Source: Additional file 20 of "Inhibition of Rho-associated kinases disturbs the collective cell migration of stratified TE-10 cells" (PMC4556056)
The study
The authors grow TE-10 cells, a line from a human esophageal squamous cell carcinoma, at high density in silicone stencils on glass so that they pile up into a multilayered sheet. They scrape away about half of the sheet with a glass slide, film the remaining part, and test what the kinases ROCK1 and ROCK2 and the GTPase RhoA do in its movement.

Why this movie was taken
It is a knockdown condition. The cells were transfected with siRNAs against ROCKs (set #1, targeting ROCK1 and ROCK2); other movies show a non-silencing siRNA control. Nuclei are green (H2B-GFP, a histone label); cell bodies and borders are not labelled. Single panel, widefield fluorescence; a companion file shows phase contrast. According to the methods, images were taken every 15 or 30 min for 48 h, beginning 24 h after wounding; the interval for this file is not stated, but about 96 distinct frames would fit 30 min. No clock or scale bar is visible.

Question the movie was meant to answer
How do cells at the wound edge and farther back in the sheet behave over time when ROCK1 and ROCK2 are targeted by siRNA?

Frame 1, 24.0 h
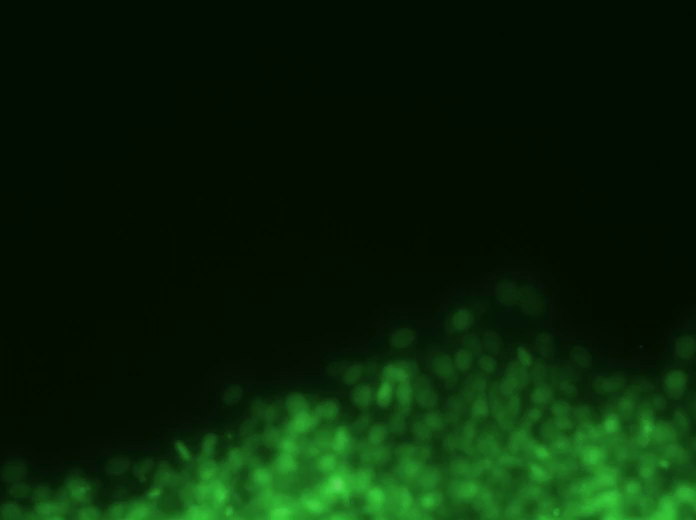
This is a piled-up sheet of TE-10 squamous carcinoma cells, scraped away on one side so that the remaining cells face bare glass. In epithelia generally, cells at such an edge extend Rac- and Arp2/3-driven lamellipodia and pull on the substrate, while cadherin junctions link them to the followers. RhoA activates ROCK1 and ROCK2, which raise myosin II activity by phosphorylating its light chain and inhibiting its phosphatase. That contractility can retract cell rears, tighten cortex and junctions, and hold a margin together, so siRNA against both kinases tests whether the sheet needs it to advance as a unit. The nuclei alone cannot show how complete the knockdown is.

A day after wounding, the sheet is still deep behind the edge: H2B-GFP nuclei overlap and their signals add up, as expected of stacked layers. Toward the glass it thins to separate, dimmer nuclei, probably in a single layer of spreading cells. The margin is uneven, with a broad bulge and a few nuclei set well ahead of their neighbours. Those cells may have detached or may still be joined through unlabelled cytoplasm. A compact, bright bar of chromatin near the edge looks like a metaphase plate seen side-on, so some cells are probably dividing.

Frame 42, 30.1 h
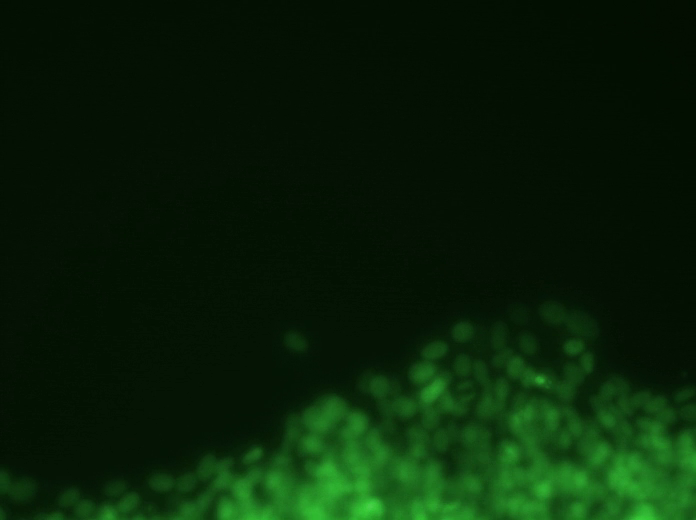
The sheet advances along nearly its whole margin by about one nuclear length over these six hours, and one cell runs ahead of it. The advance is easy to miss because the stage slides the field the opposite way: specks stuck to the glass in the phase-contrast companion move toward the stack by more than a nuclear length. The same slide accounts for the sideways shift of the bulge's leading pair, which really creeps outward.

The runaway cell had already stretched a long process onto the glass. Its nucleus lengthens and moves more than two nuclear lengths into that process between about 26 and 27.6 h, and only then, at 28–28.6 h, does the cell's tail let go of the sheet. So nuclear movement precedes rear release, and enough contractility apparently remains to retract a tail despite the siRNA. Weakened junctions could favour such an escape, but one cell does not show it.

Behind the edge, cells still divide: a metaphase plate turned by about a right angle, then split into two chromatin masses by 27 h. A second plate nearby appears to have separated by 30 h. So chromosome segregation proceeds. Wider gaps between nuclei in the bulge suggest it is loosening or thinning, though sharper focus may contribute.

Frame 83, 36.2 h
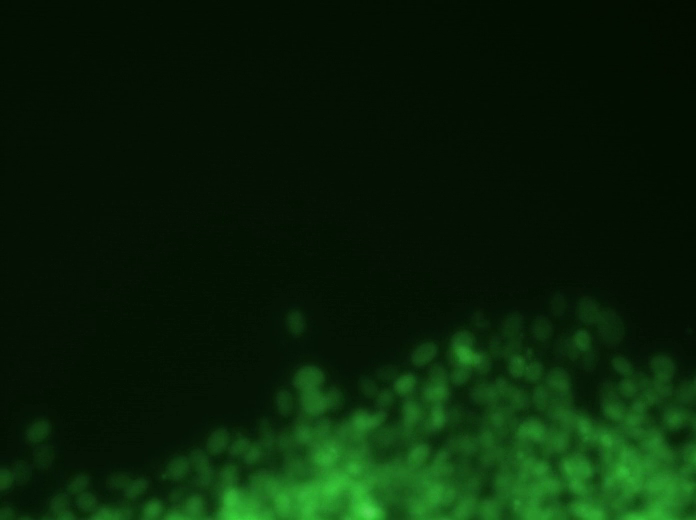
The sheet still does not advance as one front: different stretches of its margin move in different directions. A small stacked group pushes outward from the shoulder beside the bulge and narrows into a knob, while two cells on the low flank advance steadily well ahead of their neighbours. The bulge's leading pair gains almost no ground but slides about two nuclear lengths along the margin, away from the knob; the field itself ends close to where it began, so this slide is real migration. Uneven traction with weak mechanical coupling through ROCK-driven actomyosin could produce this, though a control margin might look similar.

The escaped cell has slowed to about one nuclear length in six hours. In the phase-contrast companion its rear again touches the sheet from about 33 h and broadens into two legs by 36 h, so it now tips a projection of the margin rather than migrating alone.

Cells in the bulge still enter mitosis: one nucleus condenses and forms a bar-like plate by about 32 h, and two paler masses replace it by 33 h. Another patch of chromatin becomes ragged and stretched, later leaving small specks nearby. That could be cell death or faulty segregation; histone signal alone cannot tell.

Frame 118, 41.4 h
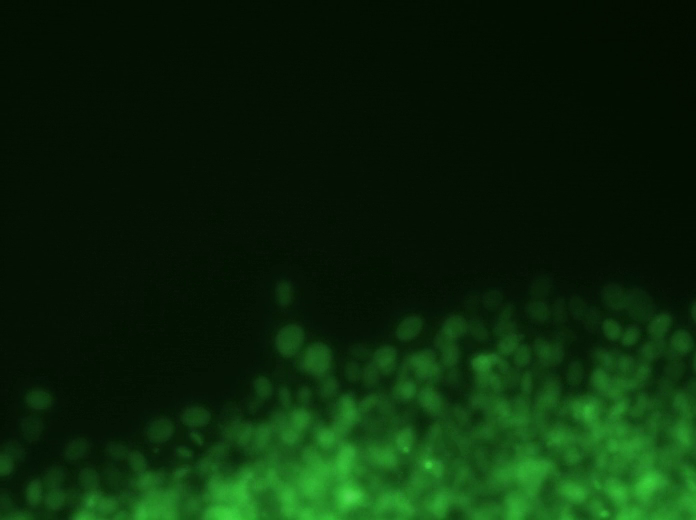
The sheet keeps advancing at much the same slow, unequal pace. The field now slides back gradually by more than half a nuclear length, which makes the whole margin look as if it moved together; beyond that slide, the knob, the low-flank cells and the far side of the bulge gain ground, while the bulge's leading pair gains little and mainly slides along the margin. Cells beside that pair move forward, and the notch behind them narrows as neighbours converge.

The knob's two front nuclei, previously overlapping, come apart and move outward fastest after about 39.7 h, closing on the escaped cell, which is still creeping outward. They may belong to two stacked cells gaining separate footholds on the glass, a way for piled layers to feed the margin, or to one large cell with two nuclei; no border is labelled here. Weak ROCK-dependent cohesion might help such movement, but this movie alone cannot show that.

Chromosome segregation continues at the edge: paired chromatin bars appear beside the knob at 38 h, and a plate on the low flank at 40.5 h becomes two separated bars. Compact bright specks deeper in the sheet may be dying cells.

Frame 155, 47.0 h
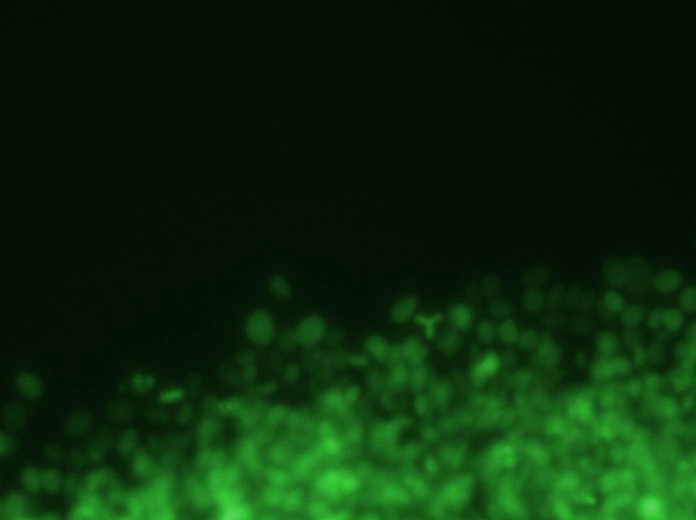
The margin keeps advancing, and the front is now made of a widening band of separate nuclei ahead of the brighter stack, so the multilayer is probably thinning into spread cells. The bulge's leading pair now gains ground, weakening the earlier view that it mainly slides. The knob's two front nuclei diverge: one moves mostly sideways along the margin, the other outward, with dimmer nuclei between them. The escaped cell hardly advances, so leaving the sheet gave it no lasting speed.

Migration and division coexist at the edge. A cell on the knob's flank segregates its chromatin into two bars by 44.3 h, and two advancing low-flank cells show condensed chromatin by 47 h. Near the margin, ragged chromatin at 46.1 h becomes a three-armed figure, most likely a tripolar metaphase. Extra centrosomes, common in carcinoma lines, could cause this. ROCK loss might contribute through failed cytokinesis, but one figure cannot link it to the siRNA.

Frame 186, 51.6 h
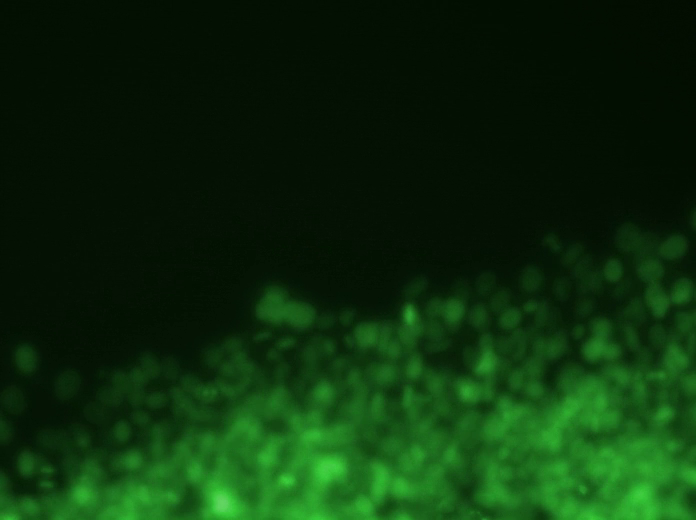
The sheet is moving forward and adding cells at its edge. Both shoulders of the margin gain more ground than the deep stack, so stage drift cannot explain all of it; the middle of the margin hardly moves. The small, dim nucleus ahead of the knob slips back slightly. Two large nuclei close in behind it, reaching one another by about 50 h and overlapping with it by 51.6 h, so the divergence seen earlier was temporary. No border is visible between the two large nuclei in phase contrast of the same field, so they may share one large cell, though two cells drawing together would also fit.

The three-armed figure breaks into separate chromatin pieces by 48.0 h, supporting tripolar anaphase, which would probably leave aneuploid daughters. Both condensed low-flank cells split into paired bars, and small, dim nuclei then fill that area. Two neighbouring plates in the bulge split almost together at 50.1 h, perhaps as sister cells in step. Another edge cell condenses from 48.6 h, rounds up and forms a plate by 49.0 h, then turns it without separating: its spindle is rotating, possibly with delayed anaphase.

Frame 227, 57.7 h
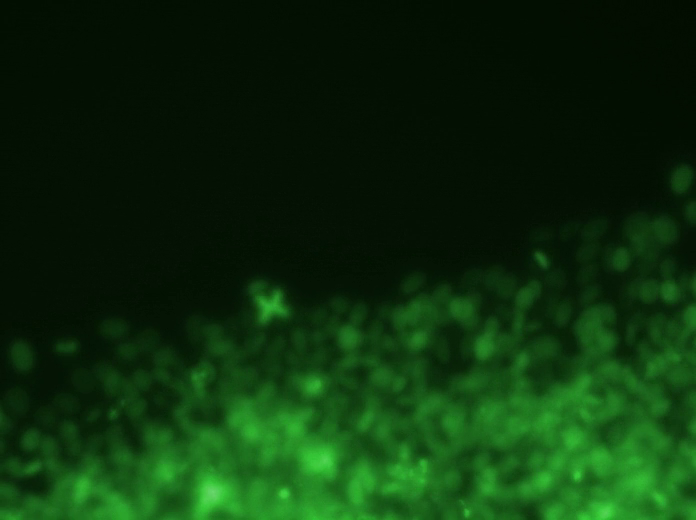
The clearest event is at the knob, where the two large nuclei that had closed together enter mitosis as one unit. They stay pressed together as pale lobes until 56.2 h; by 56.6 h a single star of condensed chromatin stands in their place, which becomes a four-armed cross by 57.7 h. Phase contrast of the same field shows one very large cell rounding up around that chromatin, so the two nuclei very probably lay in a common cytoplasm. A binucleate cell with doubled centrosomes would build such a multipolar spindle. Failed cytokinesis is one origin, and ROCK inhibition does cause it in some cancer cells (PMC10185344), but cell fusion or this carcinoma's own instability could too. The dim escaped nucleus beside the cross stays uncondensed, in its own small cell.

The long-held edge plate becomes rounder at 53.7 h and is two separate chromatin masses by 54.1 h, while its cell pinches into two rounded bodies. So after about five hours this cell completes an ordinary two-way division rather than slipping out of mitosis.

The margin keeps advancing: the low flank fills with dim nuclei, and one bulge nucleus moves well ahead, fastest in the last hour. A new plate forms on the bulge's flank at 56.6 h and is still unsplit. Fragmented specks deep in the stack suggest cell death.

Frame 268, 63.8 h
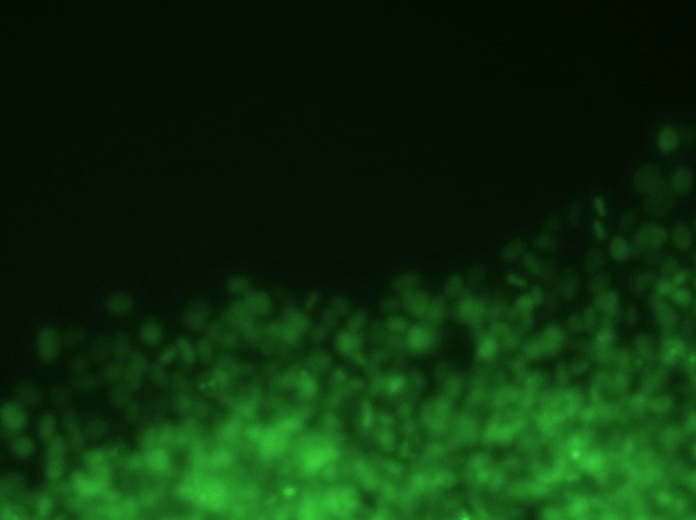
The cell at the knob completes a tetrapolar anaphase: its four-armed chromatin figure separates into four masses by 58.7 h, then decondenses into pale nuclei by 59.8 h. This supports the earlier idea of doubled centrosomes in a shared cytoplasm. In phase contrast of the same field, furrows cut the rounded body into lobes at 58.7 h, so cleavage at least begins; the lobes then flatten, and whether all sealed apart is unclear. Their chromosome sets are probably unequal, as measured after multipolar divisions in other cancer cells (PMC2289843).

Other edge cells still segregate in two directions, so the mitotic machinery is not generally failing. A plate on the low flank splits by 58.7 h, and one near the knob turns and splits by 60.7 h. The plate on the bulge's flank holds until 61.9 h, becomes rounder at 62.3 h as it probably tilts toward the viewer, and is two separate masses by 62.9 h. It therefore divides after about six hours, which suggests a delayed but successful metaphase.

The bulge extends farthest onto the glass, while the knob gains almost nothing and its dim escaped nucleus drifts sideways. Behind the front, a nucleus-free gap widens, consistent with local spreading or separation.

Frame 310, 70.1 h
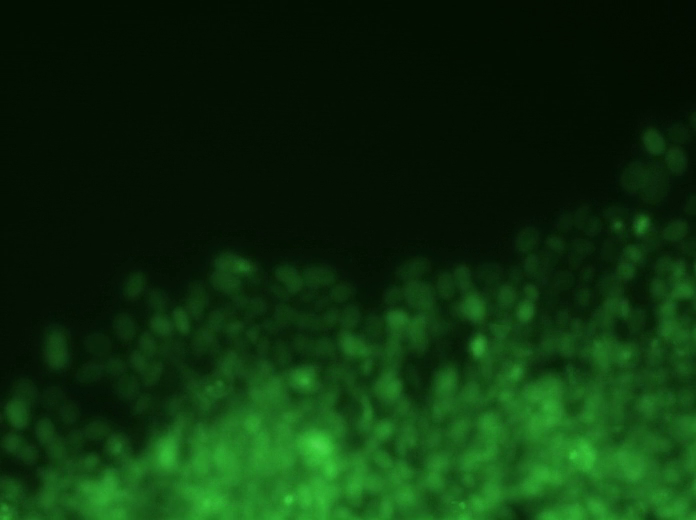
Cells along the middle of the margin, around the knob and the slope beside it, are spreading out of the stack onto the glass. From about 66.9 h, overlapping nuclei resolve into two side-by-side nuclei at the front, with a looser band of separate nuclei behind. This supports the idea that the multilayer feeds a thinner front. Advance remains uneven: these cells gain one to two nuclear lengths, while the farthest-out group with large pale nuclei mostly shifts sideways. The nucleus-free gap behind the front shrinks rather than continuing to widen, so neighbouring cells can still fill such openings.

Two anaphases visible at 63.8 h finish as their chromatin bars give way to paler nuclei. Behind the farthest-out group, a new plate at 66.9–68 h splits by 68.4 h, close to a small, persistent bright speck that may be a dying cell. A neighbouring nucleus then condenses at 69 h, and its cell rounds up.

At the knob, the escaped cell, now part of the margin, changes abruptly: its dim nucleus turns compact and bright at 65.9 h while its granular body rounds up in phase contrast. The rounded cell then shifts over a larger pale nucleus without forming bars. A dying or detaching cell would fit, and a stalled mitosis is not excluded.

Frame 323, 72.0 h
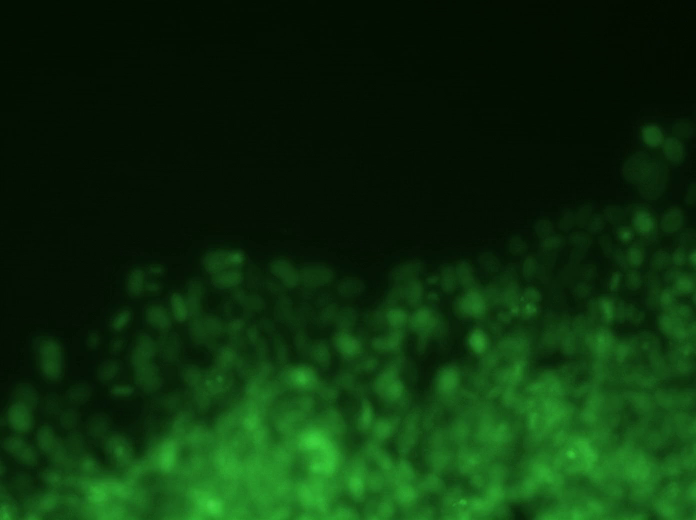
The thinned front is dividing in a burst, with several cells passing through mitosis within two hours. On the bulge-side slope, a front nucleus condenses into a plate by 70.7 h, separates into two bars by 71.1 h and leaves two paler nuclei by 72 h. Another plate in the middle of the margin splits at 72 h. On the low flank, one cell goes from plate to paired bars between 71.7 and 72 h, a pale round nucleus condenses at 71 h and is two masses by 72 h, a neighbour condenses into a bar, and another cell holds its plate from 70.5 h. Segregation is therefore often prompt despite the siRNA, and long-held plates are not the rule. Spreading onto free glass may favour cycling, but chance clustering is possible.

A cell behind the farthest-out group, condensed and rounded since 69 h, still has one undivided chromatin mass at 72 h, so it may be delayed or dying. Just behind the front, one bright nucleus breaks into specks, probably apoptosis. The escaped cell stays rounded with compact chromatin and no bars about six hours after rounding, which favours death or arrest over a normal division.

The margin barely advances overall: the slope beside the knob gains most, while the outlying low-flank nucleus slips back.

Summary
The TE-10 sheet is a piled-up store of cells beside bare glass. In epithelia generally, edge cells crawl by lamellipodia, while ROCK-driven myosin contractility and cadherin junctions coordinate them with followers. Under ROCK siRNA, this sheet covered glass from the start, slowly and unevenly. Measured against marks on the glass, the margin gained about one nuclear length from 24 to 30 h, then two to three nuclear lengths per day; stage drift hides the early gain and exaggerates the advance from about 33 to 54 h. One cell ran ahead: its nucleus moved into a long process at 26–27.6 h, its tail let go at 28–28.6 h, and it touched the sheet again from about 33 h. The low flank, the slope beside the knob and the far side of the bulge gained most; the middle gained little. A band of separate, dim nuclei widened ahead of the bright stack, which probably thinned as its cells spread onto glass. Division continued throughout, usually in two directions, alongside a probable tripolar anaphase (47–48 h), a tetrapolar anaphase (57–59 h), two plates that divided only after five to six hours, and probable cell deaths. The escaped cell rounded up at 65.9 h and did not divide.

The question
With ROCK1 and ROCK2 targeted, edge cells still move outward, but at different rates and in different directions, and they mostly stay attached. Farther back, nuclei follow into a widening, looser band, while the bright stack moves much less than the margin. Individual cells deep in the stack cannot be followed. In the non-silencing control movie, from 30 to 72 h, the margin gained about ten nuclear lengths as a broad front (seven to twelve along its length), against about four here (one to nine). So this pair suggests slower, less even advance with ROCK siRNA. It is one field each, with different starting margins, assuming equal magnification; knockdown level and off-target effects are not shown.

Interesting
First, two large knob nuclei condensed into one star inside one very large rounded cell, formed a four-armed figure and separated into four masses (55.6–59.8 h). A binucleate cell with doubled centrosomes fits well. ROCK inhibition can cause failed cytokinesis and multipolar spindles, as in BRCA2-deficient cells (PMC10185344). But a giant edge cell in the non-silencing control, with large pale nuclei, also forms a three-armed figure and breaks into several bodies (32.6–34.3 h), so the phenomenon does not require this siRNA. Multipolar divisions counted against control and siRNA-resistant ROCK rescue would show whether its rate changes.

Second, two edge plates persisted for about five and six hours (49.0–54.1 h and 56.6–62.9 h), turned, and then each split in two, while a plate near the bulge took about 1.5 h. This points to delayed anaphase, perhaps a spindle-checkpoint delay, rather than slippage. Confidence in the delay is high, in a ROCK cause low. Tubulin and cyclin B reporters, with control mitoses timed, would tell.

Third, mitoses clustered in the thinned front at 71–72 h. Spreading might release cells from crowding and promote cycling. Confidence is low, because deep mitoses are hidden and chance is possible. A FUCCI reporter and confocal imaging could compare cycling front and deep cells.

